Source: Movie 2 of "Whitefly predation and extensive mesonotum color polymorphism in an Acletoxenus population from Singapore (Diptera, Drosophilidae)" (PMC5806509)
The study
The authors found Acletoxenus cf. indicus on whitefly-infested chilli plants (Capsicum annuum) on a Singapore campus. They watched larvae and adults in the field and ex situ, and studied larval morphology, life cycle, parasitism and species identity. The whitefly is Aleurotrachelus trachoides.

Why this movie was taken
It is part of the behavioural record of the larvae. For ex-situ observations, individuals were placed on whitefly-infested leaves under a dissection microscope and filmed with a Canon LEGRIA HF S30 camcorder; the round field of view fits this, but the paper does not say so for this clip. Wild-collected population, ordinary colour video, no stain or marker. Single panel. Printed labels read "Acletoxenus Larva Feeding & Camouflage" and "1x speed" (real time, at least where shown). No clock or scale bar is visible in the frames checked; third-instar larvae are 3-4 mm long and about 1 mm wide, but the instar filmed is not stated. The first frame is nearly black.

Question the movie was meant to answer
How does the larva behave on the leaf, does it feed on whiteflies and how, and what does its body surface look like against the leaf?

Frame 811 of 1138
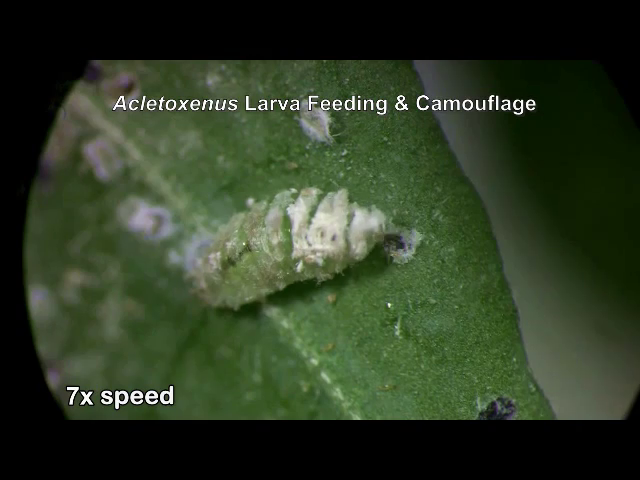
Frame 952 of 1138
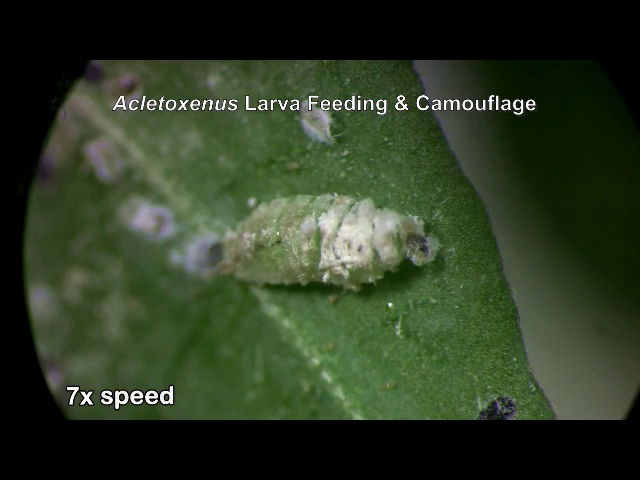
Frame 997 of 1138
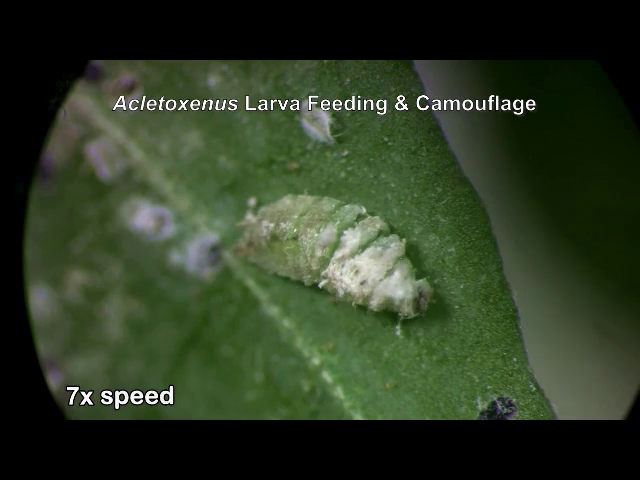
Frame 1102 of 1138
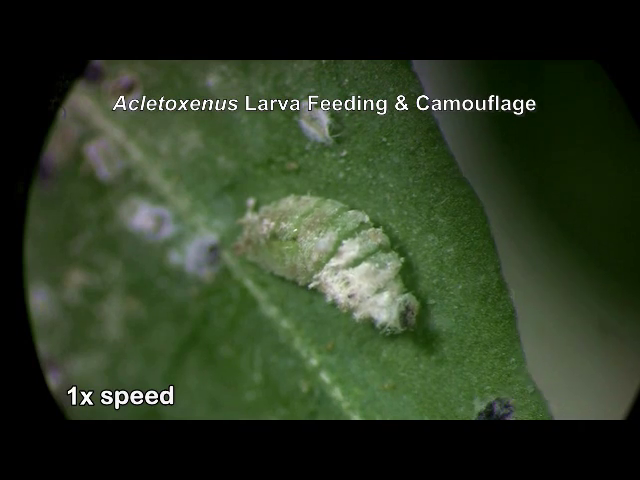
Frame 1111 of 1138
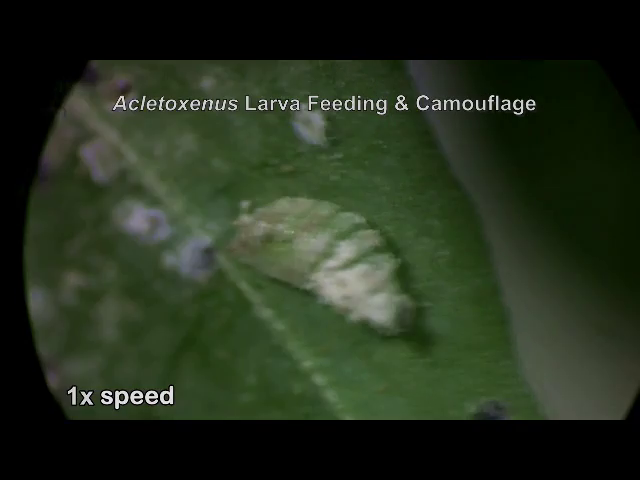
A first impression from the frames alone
Detached prey is kept on the raised head as a cap while the larva swings, crawls and turns. Seen: after the case is tipped off the leaf it stays at the head through stretching, shortening, side swings, rear steps and a turn to a new heading, and is still there at the end. By frames 1018-1102 a shadow offset from the tip suggests the head and case are held clear of the leaf. Known: the caption says emptied, dislodged cases are often glued to the body. Inference: there may be a distinct handling stage between dislodging and gluing, in which prey is drained off the leaf, turned to reach remaining contents, or brought toward the back. The wax-fringed case also covers the otherwise bare head for that time. Neither intake nor transfer is seen.

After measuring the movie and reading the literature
Fly maggot carries off emptied prey, then drops it
In two of two filmed meals, probably by one animal, a whitefly-eating fly maggot pulled its prey off the leaf and held it on its head; one case was seen being put back on the leaf, and the other very probably ended up there too, not glued to the maggot.

What is missing comes first: intake, emptiness of the carried case and the means of holding cannot be tested in these films, and the feeding figure (Figure 4) is not supplied.

The carrying is real. In Movie 2 the prey is tipped off the leaf at frames 799-809. A zoom cut at 809/811 hides how it then comes to point forward. From 811 to 1099 the case is at the head in 41 of 41 images; an automatic test finds it in 80 of 83 and in 0 of 23 images of the bare head. The leaf glint holds still while the head and case swing up twice, stretch and turn. A shadow appears beyond the tip only at 1003-1097, so raising is supported for that part; it shortens by 1021, and earlier the case at times lies near the leaf.

Movie 1 holds the second meal. The case is levered off at about 657, held edge-on to 747, laid down at 749 and left on the leaf by 811. So 2 of 2 filmed meals include lifting and holding. These are probably one animal and cannot speak for the species.

The first reader asked whether carrying leads to gluing. Movie 3 shows the leaf of Movie 2. After matching seven landmarks, the eaten whitefly's place is bare, and a white-fringed case lies at a place that was bare in Movie 2. The likeliest reading is that the carried case was dropped there. It was not followed on film, one landmark fits poorly, and other debris could lie there. A similar match for Movie 1 failed. In sum, release is seen once and inferred once; gluing is seen in neither.

The interpretation is therefore partly supported. A handling interval exists. Draining off the leaf remains possible: an orange patch persists in the case and the head moves more in Movie 1 while holding, but so does the body, and Movie 2 renews its image too rarely at 7x. Brightness gave no evidence of emptying. Transfer to the back has no support here, and a protective cap is only a matter of position.

The nearest paper I opened is the source itself, which reports stabbing, emptying, dislodging and frequent gluing, but no carrying or discarding. Two old works that it cites, from 1932 and 1981, could not be read and may hold this. Searches found no other account. The value is modest: a handling detail, and a hint that many cases may be thrown away. Uncut real-time side views of many larvae, counting cases dropped and kept, would decide it.

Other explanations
1. Feeding continues off the leaf, with the case turned to reach remaining contents (about 20%; it could also precede dropping). For: orange patch in the case at 811-965, changing angle to the head, active head in Movie 1 (head-patch change 6.4 held, 14.5 after laying down, 2.5 before). Against: body patch rises too (5.9 held, 2.25 before) and zoom changes; no rhythm in the short real-time tail; the 7x part renews its image only about every 6 frames.
2. Carrying is the first step of gluing to the back (about 7%). For: caption, text, and the wax-covered larva. Against: 0 of 2 transfers seen, 1 of 2 releases seen, and the probable dropped case in Movie 3.
3. Protective cap: no test possible here; position alone (about 3%). 
4. Artefact of cuts or drift: rejected for 811-1101; the 809/811 cut hides one step.

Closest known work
Nearest opened: PMC5806509 itself. Same: the films, stabbing, emptying, dislodging and often gluing. Left as new: the larva's own lifting, carrying through swings and a turn, and release of the case without gluing. PMC3016995 (opened at keyword passages): ladybird larvae puncture and suck whitefly nymphs; no lifting in the passages found. PMC12302502 (opened at keyword passages): passive debris cloaking by adhesive secretion in beetles; no prey handling. PMC6226488 and PMC10130711 (title and opening only): debris-carrying lacewing larvae; assassin bugs using sticky resin. Clausen and Berry 1932 and Ashburner 1981 could hold the observation and were not reachable. From general knowledge, untested: hoverfly maggots lift aphids while sucking; searches returned no paper showing it.

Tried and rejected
Against or uninformative: dark-area of the case as emptying, falls when it turns end-on. Orange-pixel count, only a few pixels at 903-915. Head-patch change as pumping, confounded by zoom, body motion and held frames. Brightness of the Movie 1 case before and after lifting: upper values inconsistent (75th percentile 169-188 before, 142-177 after) and boxes not matched, so no evidence of emptying. Mapping Movie 1 onto Movie 3: four landmarks, leave-one-out 18-95 px, predicted (269,221) while the crescent-shaped case in Movie 3 is at (309,294), so I do not claim that it is the Movie 1 case. Movie 3 white lump near the larva at 557-1001: already on the leaf, not carried prey. Absolute time and size: no frame rate or scale bar.

